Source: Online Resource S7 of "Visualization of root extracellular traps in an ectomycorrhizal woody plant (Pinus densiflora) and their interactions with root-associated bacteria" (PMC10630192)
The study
The authors image the material around the primary root tip of newly germinated Japanese red pine: cells shed from the root cap (root border cells, elliptic or oblong, and sheet-like border-like cells) and their secretions, including mucilage. They study how this material interacts with bacteria isolated from pine roots.

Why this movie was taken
It is one of three movies (S6-S8) of root cap material with bacteria. For these observations, the root tip was kept in bacterial suspension in darkness at 25 °C for 2 days; the material was then detached, rinsed twice with sterile water and stained with 3% crystal violet (purple), which stains the shed cells and makes mucilage visible. Single bright-field view, light microscope. The strain is not labelled; it is probably Bacillus sp. O-EM7 or Paraburkholderia sp. O-NM9 (unsure). In some observations the liquid was gently agitated; whether it was here is not stated. Frame interval, playback speed and scale are not given.

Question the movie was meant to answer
Where are the bacteria relative to the shed cells and mucilage, and how do they move, if at all?

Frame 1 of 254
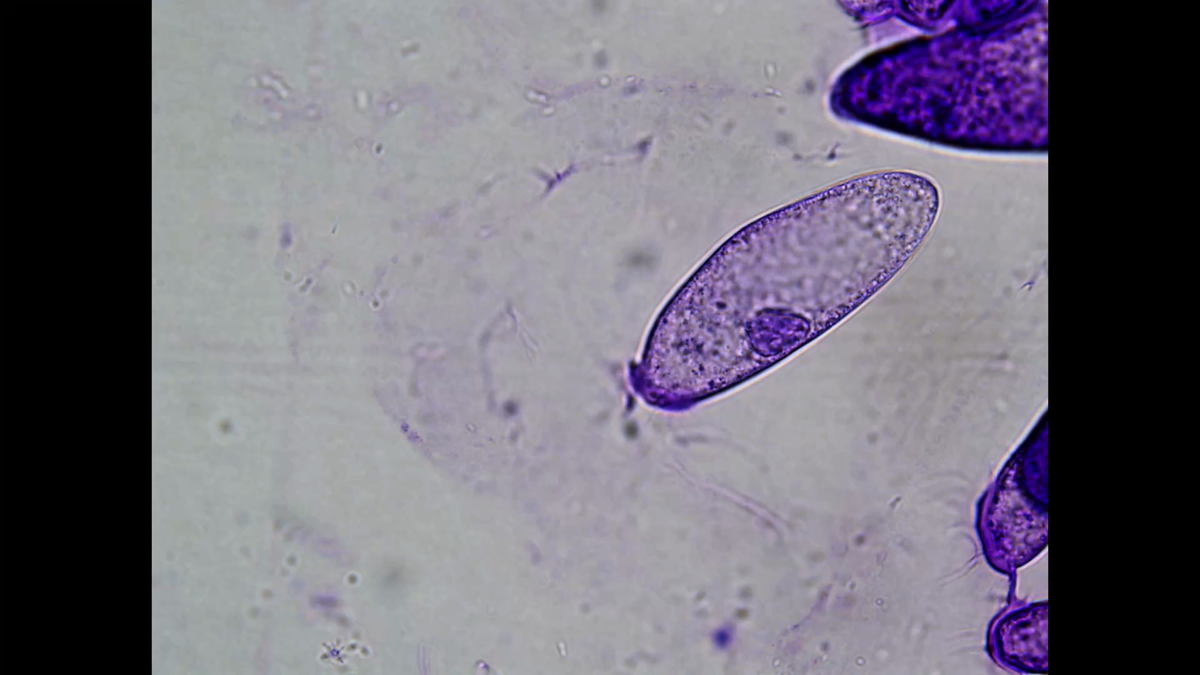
The root cap of a young pine root continually sheds border cells and secretes mucilage, together forming a root extracellular trap around the growing tip. In other plants, such cells stay alive for a time after release, and their secretions, which include polysaccharides, proteins and extracellular DNA, can lubricate the tip, feed bacteria or immobilise them. Here the detached material, after two days with bacteria, is probed for where the bacteria lie and whether they can still move.

The central elliptical border cell is separated from its neighbours but structurally intact, with a smooth wall, a stained nucleus pressed to one side, and granular cytoplasm concentrated at the poles and edges around a paler region, probably the vacuole. Its stained nucleus and contents suggest that crystal violet has entered and probably killed it, so intact shape is not evidence of life. One pole carries a dense stained cap, perhaps mucilage or a remnant of its former attachment. Mucilage extends into the liquid as faint films and threads; fine fibrils fringe the cells nearby, and a strand joins two of them. Small pale rods, some along these threads, are probably bacteria, though debris is possible. A single frame cannot tell whether they are swimming, drifting or held.

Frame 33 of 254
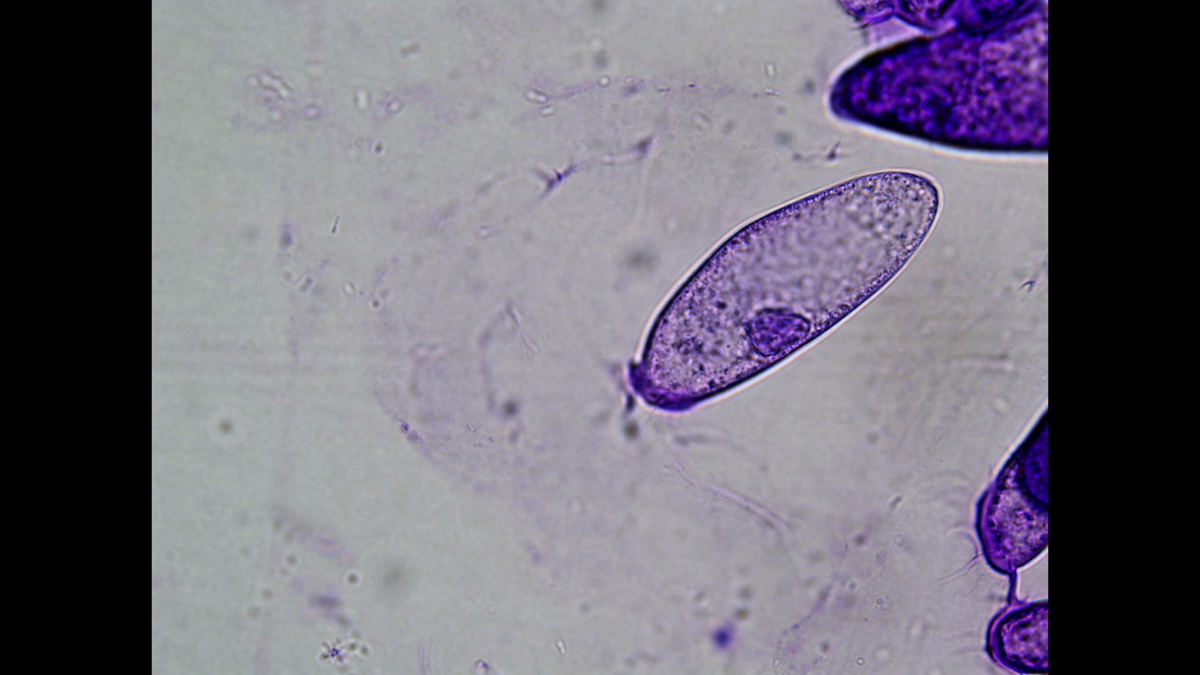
The mucilage network and its small rods hold their places over this interval, except for one brief nudge. Early on, the outer mucilage swings a short way round the border cells and settles back within a few frames, while the cells themselves hardly move. A slender pale rod at the outer edge makes almost the same small excursion as the stained clump near it and returns with it. Before and after this, the rods along the thread nearest the large, dark border cell keep their positions and orientations, and so do those farther out where little mucilage is stained. None swims away.

A free body this small in water should at least jitter by Brownian motion, even if dead, so the rods are probably held. The outer rod's shared excursion favours attachment to mucilage over sticking to the glass; for the others, stillness alone cannot separate these two. With no frame interval given, slow movement could be missed.

Inside the central border cell, the nucleus and the coarse granules stay put, with no visible cytoplasmic streaming, which fits a cell killed by the stain. The slight changes in granule texture come from a small focus shift.

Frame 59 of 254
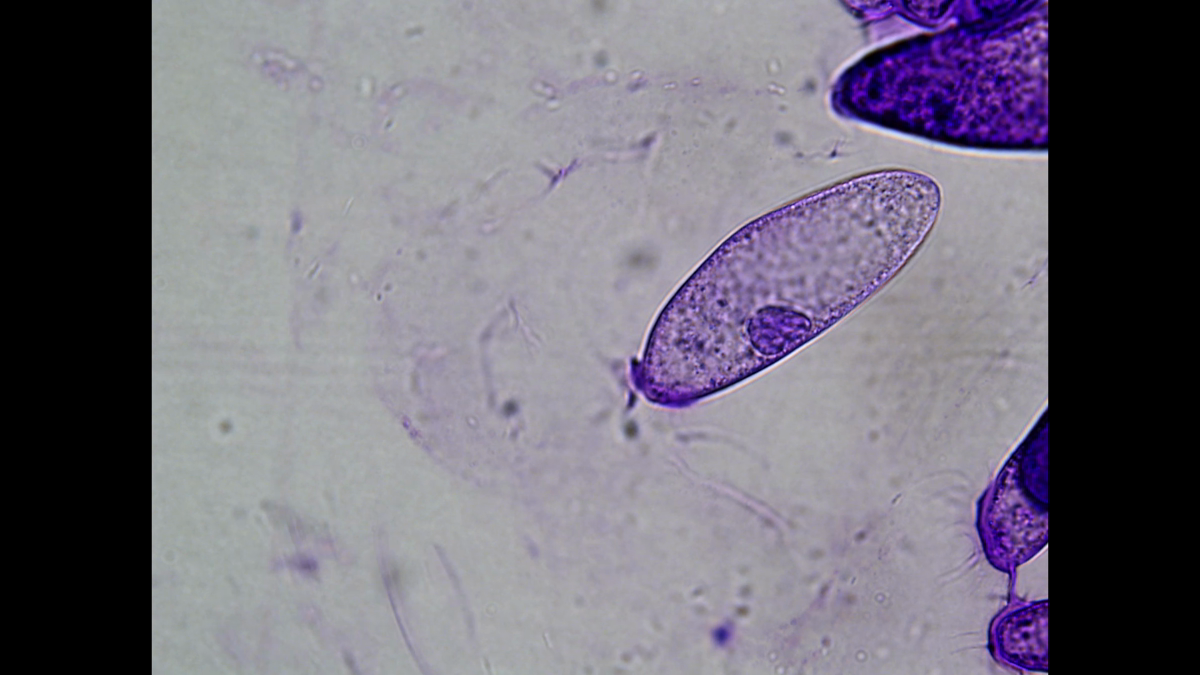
The loose outer mucilage now swings back and forth around the border cells while the part near them stays anchored. It first slips one way round, carrying its farthest strands out of view, and then swings the other way, bringing them well into view; this cycle repeats. The stained film beside the strands shifts with them, the clump and slender rod on the outer edge move less, and the branched thread nearer the central border cell much less again. The movement runs along the network's edge, neither toward nor away from the cells. A displacement that grows with distance and reverses suggests a tethered, stretchy gel pushed by moving liquid, perhaps gentle agitation, which is not confirmed here.

This refines the choice between mucilage and glass. Outer rods travel with nearby mucilage, and the rods along the thread by the large, dark border cell shift with that thread by several times as much as the cell does. Both are probably held by mucilage and not stuck to the glass. No rod clearly swims independently, so the motion looks passive. The central border cell is nudged only slightly, its nucleus moving with it; its altered outline and granule texture reflect focus.

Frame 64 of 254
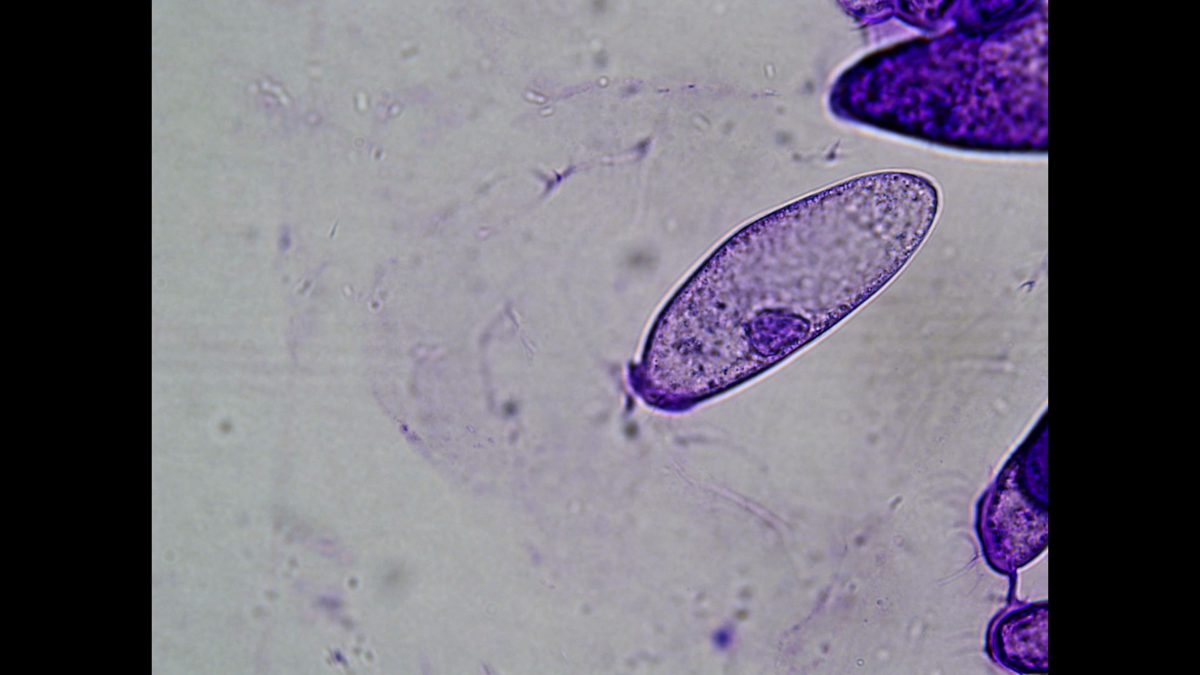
The outer mucilage swings back the other way round the border cells, overshoots its resting position, and then settles close to it. The farthest strands slip out of view early in the interval, the stained film follows in the same direction, and the clump on the outer edge moves nearly as far as the film before both return. The branched thread nearer the central border cell shifts several times less. This graded displacement again fits a soft, tethered gel. The overshoot suggests that the liquid itself reverses, since slow recoil alone would be expected to stop near rest. Cells actively pulling on the gel would be an unlikely explanation, because the border cell is only nudged as a whole.

The pale rods among the outer mucilage swing along with it. Those on the thread near the large, dark border cell shift with their thread and keep their arrangement along it. That supports passive carriage and gives no sign of swimming, although it does not show whether the rods are alive. The sharper border-cell wall and darker granules reflect refocusing, which also alters the rods' contrast.

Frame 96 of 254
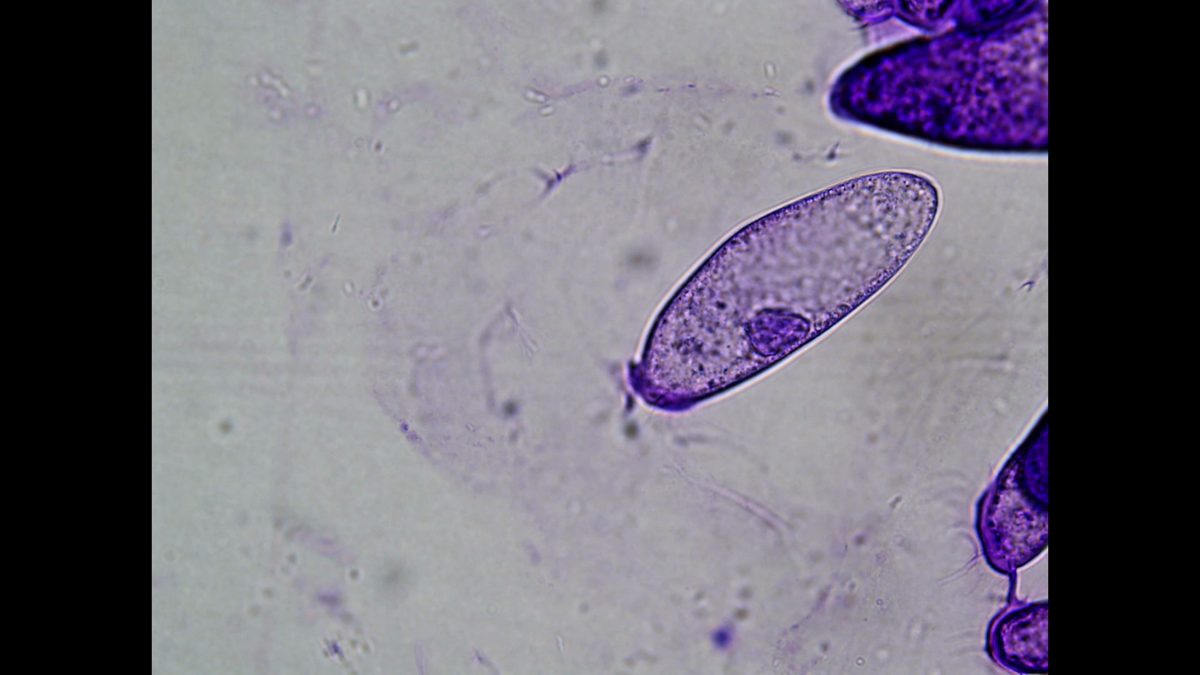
The outer mucilage goes through further swings in both directions around the border cells, then returns close to its starting position, so the gel is deformed repeatedly without visibly tearing. After a small swing that brings the strands into view, it creeps back slowly. It then swings far the opposite way, taking the strands out of the field, and straight after that makes its largest sweep into view before slipping back. During the largest excursions, the stained film travels farthest, the outer clumps and pale rods less, and the threads beside the central border cell barely at all.

This recovery strengthens the case for a tethered, deformable network carrying the outer rods. Swings to either side of rest show that recoil alone cannot be driving it, so the liquid probably reverses direction. The slow creep between swings could be recoil of the gel, residual flow, or both. The rods in and beside the mucilage keep roughly the same spacing and are probably retained by it. One lone rod, between the outer strands and the dense clump, shifts slightly the opposite way to the creeping gel; this alone does not show swimming. The border cell's nucleus and coarse granules stay in place apart from small whole-cell nudges; its changing edge contrast comes from focus.

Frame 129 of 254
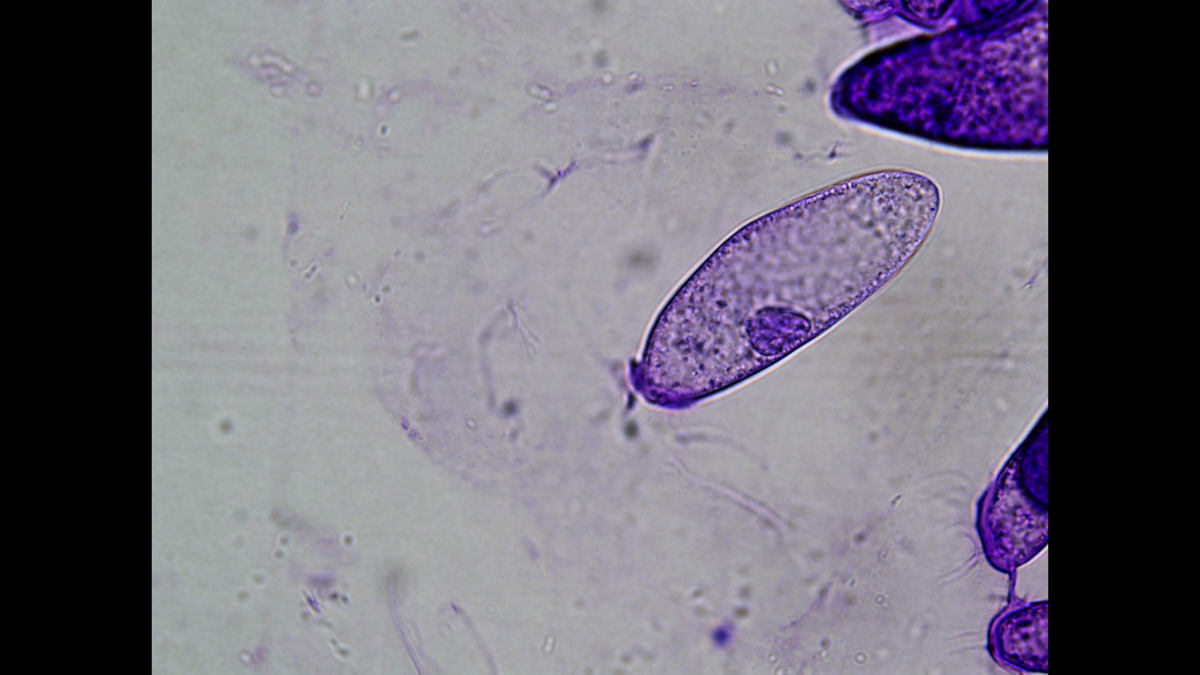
The mucilage network creeps and rests for the first half of this interval, then makes a large double swing, comes back, and is partly pulled again by the end. The strands first slip out of the field as the outer edge swings one way round the border cells. Almost at once the network reverses and sweeps the strands far into view, drawing the stained film and its cluster of small rods along, then returns close to rest before a smaller sweep in the same direction. A pause followed by sudden movement to both sides of rest suggests intermittent, reversing liquid; a gel simply recoiling would not start a new excursion by itself.

The slender pale rod on the outer edge and the stained clump near it follow these swings in the same direction, the rod going a little farther. That supports rods being carried with the mucilage, probably embedded in it or stuck to it, though liquid moving both together could look similar. Rods on the thread by the large, dark border cell shift with their thread and return. During the quiet phase, the lone rod between the outer strands and the dense clump drifts by less than its own length while the outer gel creeps the other way, so it may not be held by that gel. No rod clearly swims. The central border cell is nudged as a whole, with focus changes.

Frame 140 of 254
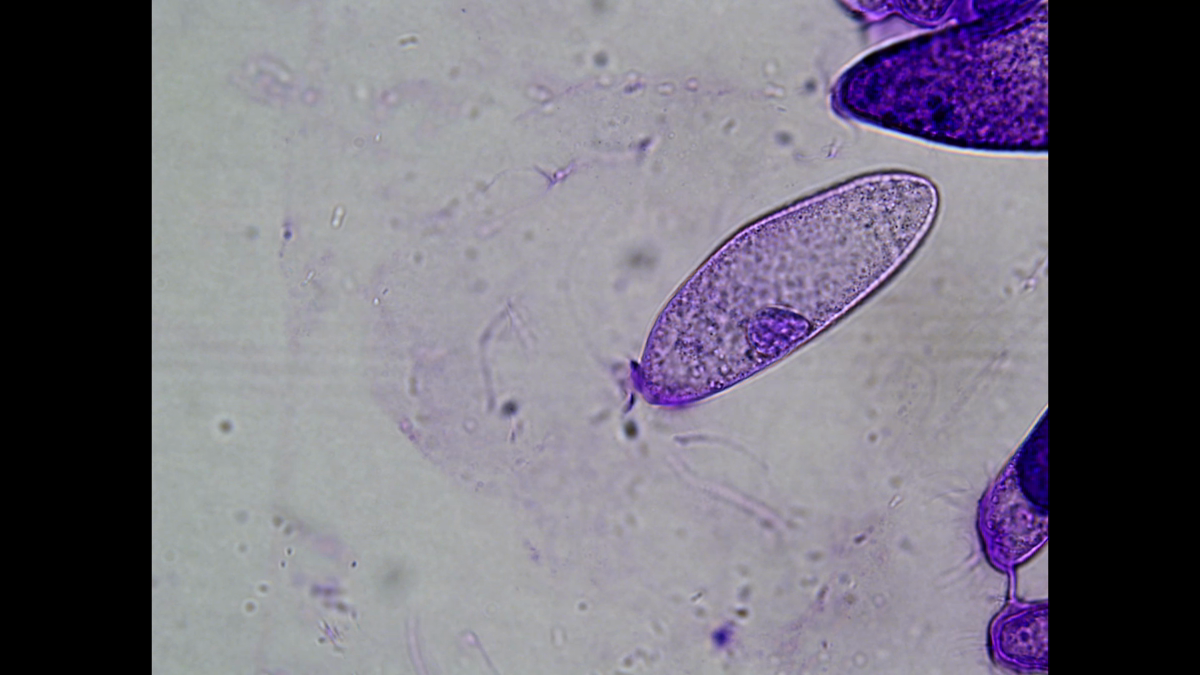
The outer mucilage swings partway back toward its resting position after the last pull, takes one further small pull, and returns again. Its farthest strands slide back around the border cells and the film with its rod cluster shifts in the same direction, while the threads beside the central border cell hold. Elastic recoil or reversed flow could each produce the return; the second small pull suggests that the liquid has not fully settled.

Refocusing accounts for much of the remaining change, and it adds depth information. As the focal plane moves through the sample, some rods near and beyond the outer edge become conspicuous while others fade, so the rods probably sit at several depths. That makes it unlikely that all of them are stuck to one glass surface. One conspicuous rod has shifted by about as much as the stained clump beside it, again fitting passive carriage; none clearly swims.

In the border cell, fine granules come into view near the wall around the paler middle, consistent with a thin layer of cytoplasm around a vacuole. Its nucleus stays put.

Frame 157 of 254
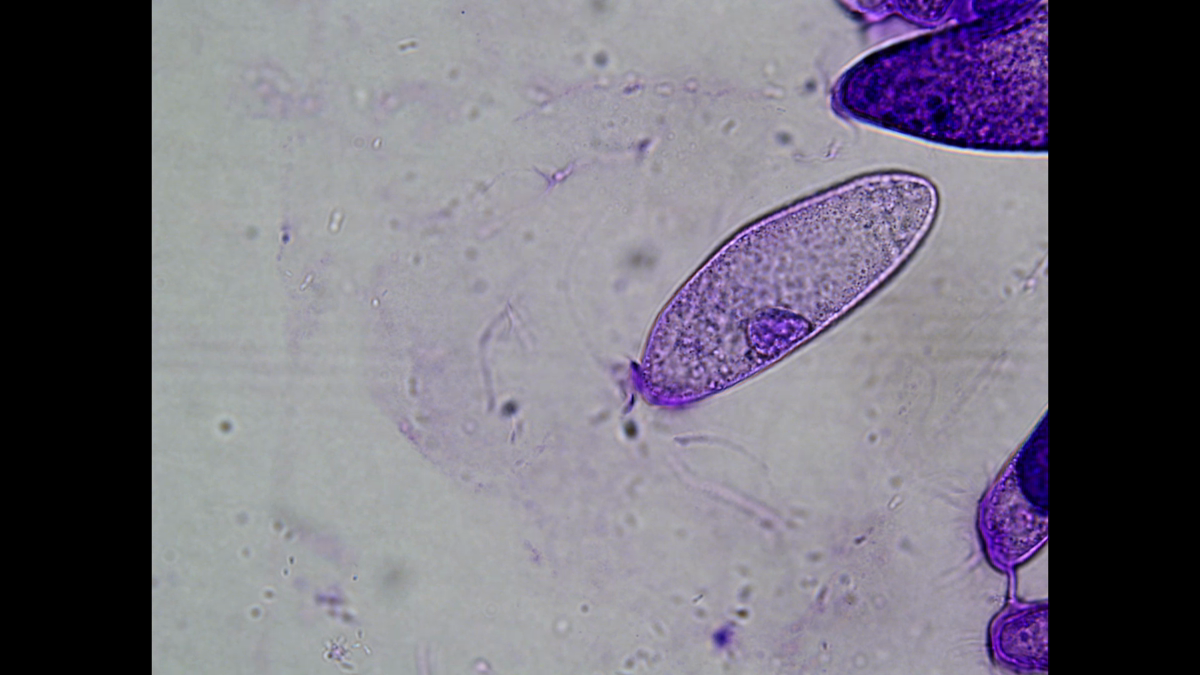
The outer mucilage creeps slowly back toward its resting position throughout this interval, with no new pull. The farthest strands withdraw around the border cells until little of them remains in view, and the nearby stained film and its rod cluster shift the same way, more and more slowly. The threads beside the central border cell hold their positions, so the network is still anchored near the cells. This slow decay is what a soft viscoelastic gel would do after a pull, although fading flow could look similar.

The cluster stays compact as it is carried, with its rods gathered around faintly stained material. Its rods are therefore probably bound together by mucilage, by bacterial polymer, or by both; the stain cannot tell these apart. Rods along the outer edge shift slightly with the neighbouring stained specks. The lone rod between the outer strands and the dense clump behaves differently: it drifts slowly against the direction of the creeping gel and its outline rounds up, as if tilting end-on or leaving focus. It is probably free in the liquid. Its drift could be flow, Brownian motion or weak swimming.

The central border cell keeps its outline, nucleus and coarse granules in place. The small changes in its granule texture are from focus, so there is still no sign of cytoplasmic streaming.

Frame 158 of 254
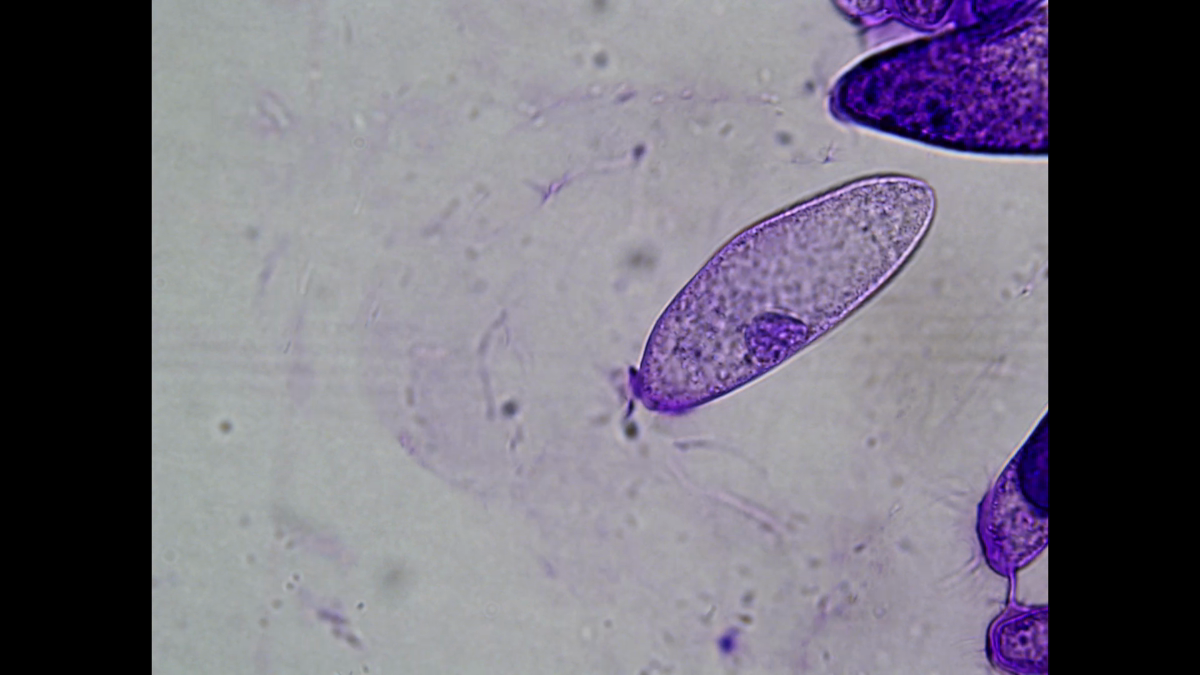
The creeping mucilage is pulled abruptly, within a single frame interval, and this time the inner network and the border cells move more than in any earlier pull. The outer mucilage swings a long way round the cells, and the branched thread near the central border cell is dragged clearly with it. The dense clump on the opposite side shifts a shorter way in a different direction. Together these displacements trace a turn around the cells, so the gel shears or swings around its attachment there, probably under a fresh pulse of liquid. Rods among the outer mucilage look thin and streak-like; movement during the exposure is one explanation, and defocus or tilt is another.

The central border cell and the large, dark one also shift slightly in the same direction, the central cell's nucleus travelling with its wall. That is displacement of whole cells, not cytoplasmic movement. The inner anchor is therefore not completely rigid, although the threads by the central cell's capped pole move little. Refocusing accounts for the altered wall contrast and granule texture.

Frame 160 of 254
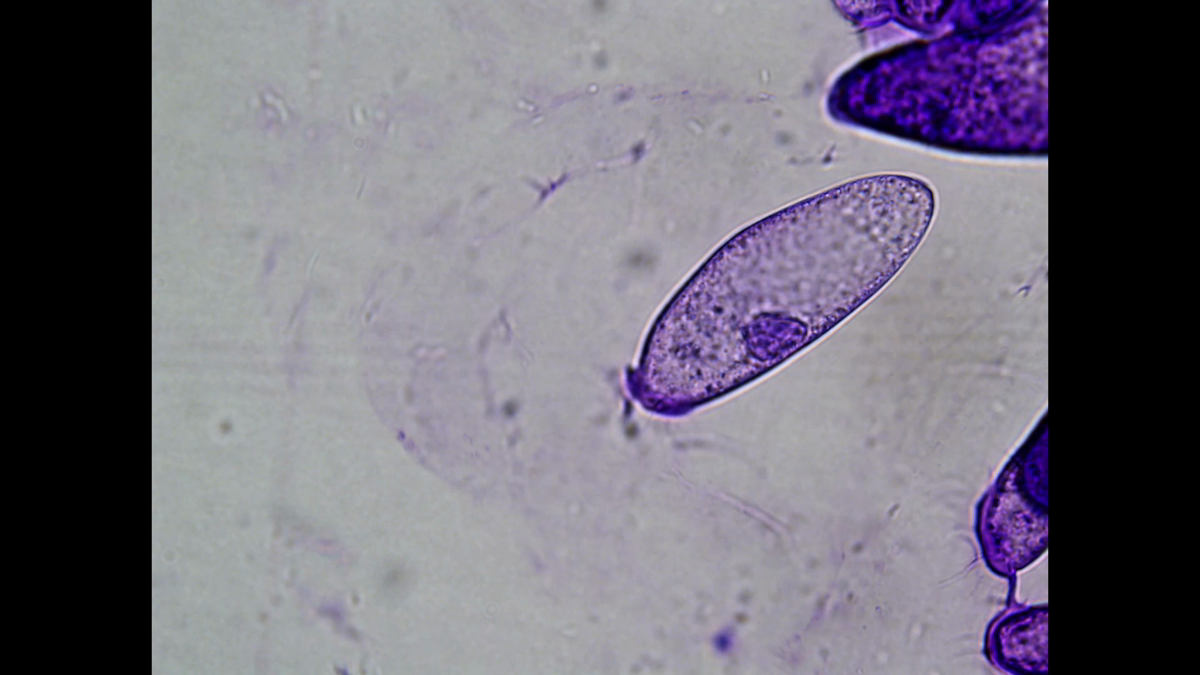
The root extracellular trap mostly settles over these two frames: the mucilage near the border cells holds, while the outer mucilage and one dense clump slip only partway back. The gel is probably near the end of the last pull, though slow continued flow is possible.

Slender, streak-like forms in the outer mucilage persist close to their previous places. Some may therefore be fibrils or defocused rods, and not rods in rapid motion.

Refocusing makes short pale rods stand out near the large, dark border cell. They keep their positions and orientations, some lying off the visible thread, which again suggests retention by faintly stained mucilage; none swims.

The central border cell's nucleus stays fixed within its wall. The new focal plane shows granules lining the wall and gathered at both poles around a paler middle, supporting a thin cytoplasmic layer around a vacuole rather than any rearrangement.

